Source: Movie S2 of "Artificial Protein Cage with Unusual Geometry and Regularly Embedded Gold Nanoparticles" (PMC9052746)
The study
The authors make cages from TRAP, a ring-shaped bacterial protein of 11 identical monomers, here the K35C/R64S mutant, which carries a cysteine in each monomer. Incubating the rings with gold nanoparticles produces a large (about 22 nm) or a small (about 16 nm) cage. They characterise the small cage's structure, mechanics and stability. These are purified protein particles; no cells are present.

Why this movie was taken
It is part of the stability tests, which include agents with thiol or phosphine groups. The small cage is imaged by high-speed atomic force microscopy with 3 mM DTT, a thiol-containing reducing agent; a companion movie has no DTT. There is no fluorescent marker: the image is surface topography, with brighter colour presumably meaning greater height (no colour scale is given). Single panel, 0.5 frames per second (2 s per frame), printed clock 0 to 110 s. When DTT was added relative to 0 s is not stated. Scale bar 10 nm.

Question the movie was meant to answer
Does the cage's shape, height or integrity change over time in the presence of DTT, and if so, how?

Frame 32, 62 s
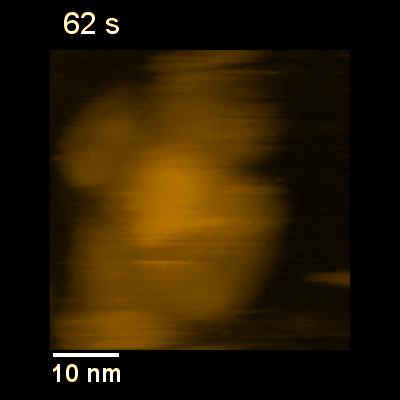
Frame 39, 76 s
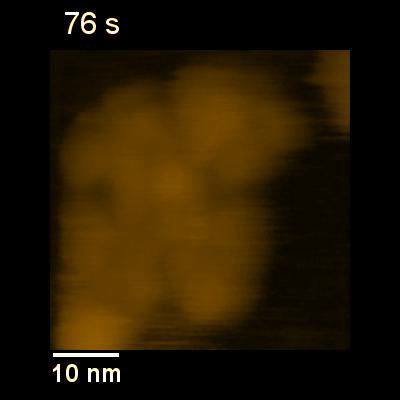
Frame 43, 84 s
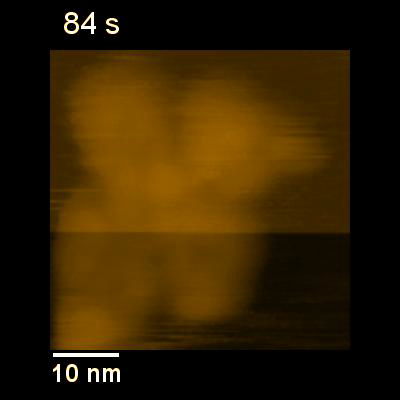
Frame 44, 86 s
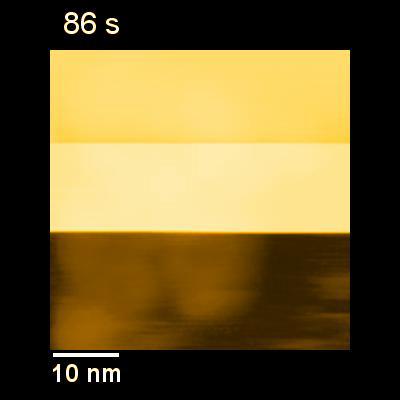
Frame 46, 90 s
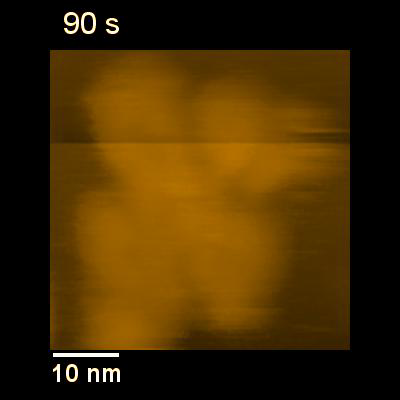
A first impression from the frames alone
A small raised bead sits at the hub of the cluster, at nearly the same place as the last tall patch. Seen: at 74-80 s a compact raised spot, roughly 5 nm across and smaller than a ring-sized lobe, sits at the meeting point of the lobes. It lies within a few nanometres of the patch that was last to collapse at 62-66 s, and faint raised streaks return at the core at 110 s. Established: gold nanoparticles were used to make these cages. Inference: the bead could be a gold particle or cluster trapped inside or bound to several cysteines, acting as a residual crosslink that keeps the pieces together. Overlapping ring edges or a protein fragment are simpler alternatives.

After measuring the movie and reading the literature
Small bump on collapsed protein cage, identity unknown
After one protein cage collapses into a flat patch of rings, a bump just under 1 nm high stands at the centre for five scans; it is real, but similar bumps appear elsewhere on the patch in other scans, and nothing in the film shows that it is gold or holds the rings together.

The tests that would settle the question cannot be run here: topography cannot tell gold from protein, and no gold-free cage was filmed. What follows concerns one collapse in one movie.

When the gold-linked small TRAP cage falls apart in DTT it leaves a flat patch of lobes. The first reader saw a bead at its centre and suggested trapped gold holding the pieces together.

The bead is real. It is present in 5 of 5 consecutive scans (74-82 s), standing 0.7-1.0 nm above its surroundings and about 5 nm wide, against 0.13 nm scan-to-scan variation, with matching hub patterns at r = 0.94-0.99. Heights assume that the colour bar of Fig 1f applies. While present it is the tallest fully imaged peak, tied once by a mound cut off by the frame. That favours something distinct.

Against this, bumps of similar prominence arise elsewhere on the patch in 7 of the 18 scans counted, six of them on the upper-right lobe. The patch is 3.4-3.5 nm high, matching the 3.5 nm shell thickness, so I infer one layer of rings. A ring tilted by about 7 degrees would give such a bump.

The link to the last tall patch is half right. That ring-sized patch was centred 2-3 nm away, but at 72 s there was no compact spot. The bead fades between 82 and 92 s, when whole rows jump in height, so tip disturbance may explain its loss. A core spot at 110 s, in one scan, is weak evidence of return.

The tether idea finds no support: the cluster stays one main piece before and after the bead, although sticking to the surface would do the same. Gold itself stays possible. The intact cage carries a particle at each three-ring junction, but inside the shell thickness, where it would hardly protrude.

The paper does not describe the bead. Its printed frames end at 70 s, and Figs 2-4, S4 and S10 do not address collapsed clusters in DTT. The nearest separate paper opened, PMC9585630, filmed gold(I)-linked cages breaking up in DTT; the passages read mention no bead, and its movies were not viewed. The no-DTT movie has no collapsed cluster to compare.

Verdict: a real but minor bump, seen once, most simply protein relief. What is seen is its height, place and timing; its material, cause and any mechanical role are untested.

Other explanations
1. Gold particle or cluster on or among the rings: about 15% (judgement). For: 1-3 nm gold cores were used; cryo-EM places one between each three rings, 20 per cage; the bead is the tallest compact feature while present and lies where lobes meet. Against: topography has no material contrast; Fig S10 shows the gold within the shell thickness, so gold staying there would hardly protrude; 20 particles might give many beads, and at most 2 interior peaks of 0.6 nm or more are found per scan, although buried or etched gold would escape this count; similar bumps come and go elsewhere.
2. Gold as the crosslink holding the pieces: about 3% (judgement). Against: the bead is absent in frame 37 and weak in 46-49, yet the cluster stays one main component over frames 35-56 (small extra patches in frames 39-41, with the object at the upper-right frame edge). A weak test, since rings may stick to the surface.
3. Other or mixed: about 12%, including stray material or a tip effect. Onset as pure noise or a streak is unlikely (five matching scans). Its FADING coincides with the z jumps of frames 43-46, so tip displacement or changed force cannot be separated from a molecular change.

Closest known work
PMC9052746 (source, opened): same movie, gold at three-ring junctions, DTT disassembly. It does not mention the bead.
PMC9585630 (opened, targeted passages): nearest separate paper. TRAP S33C gold(I) cages disassemble under DTT in HS-AFM within 120 s, with height profiles. Same kind of experiment, different cysteine position and gold(I) linkage. No bead in the passages read; its figures and movies were not viewed.
PMC8512669 (opened, targeted passages): gold(I)-linked TRAP-cage opened by reducing agents; no collapsed-cluster topography in the passages read.
Imamura 2015 and Malay 2019 are cited there and were not read.
Left as new: only the undescribed bump, seen once.

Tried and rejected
Noise or scan streak: rejected (0.13 nm scan difference; r = 0.94-0.99 over five scans). Unbroken remnant of the last tall patch: not supported (frame 37). My own first claim that the bead is no taller than other bumps: wrong for frames 38-42, where it is the tallest fully imaged peak, tied once; replaced by the count that other interior bumps reach 0.6 nm in 7 scans. Unique to the hub: rejected by that count. Tether: connectivity does not follow bead prominence (footprint 1054 nm2 in frame 42, 990-1006 nm2 in 47-49, one component), a weak test because of surface adhesion. First prominence comparison was biased by cluster edges; the profile value for the lower-right lobe has the same bias and is no longer used. Bead count as a test of 20 gold particles: weak, since buried gold is invisible to AFM. Output for frame 55 was cut short and frame 56 was not printed in a check, so counts there cover frames 35-43 and 46-54 only.

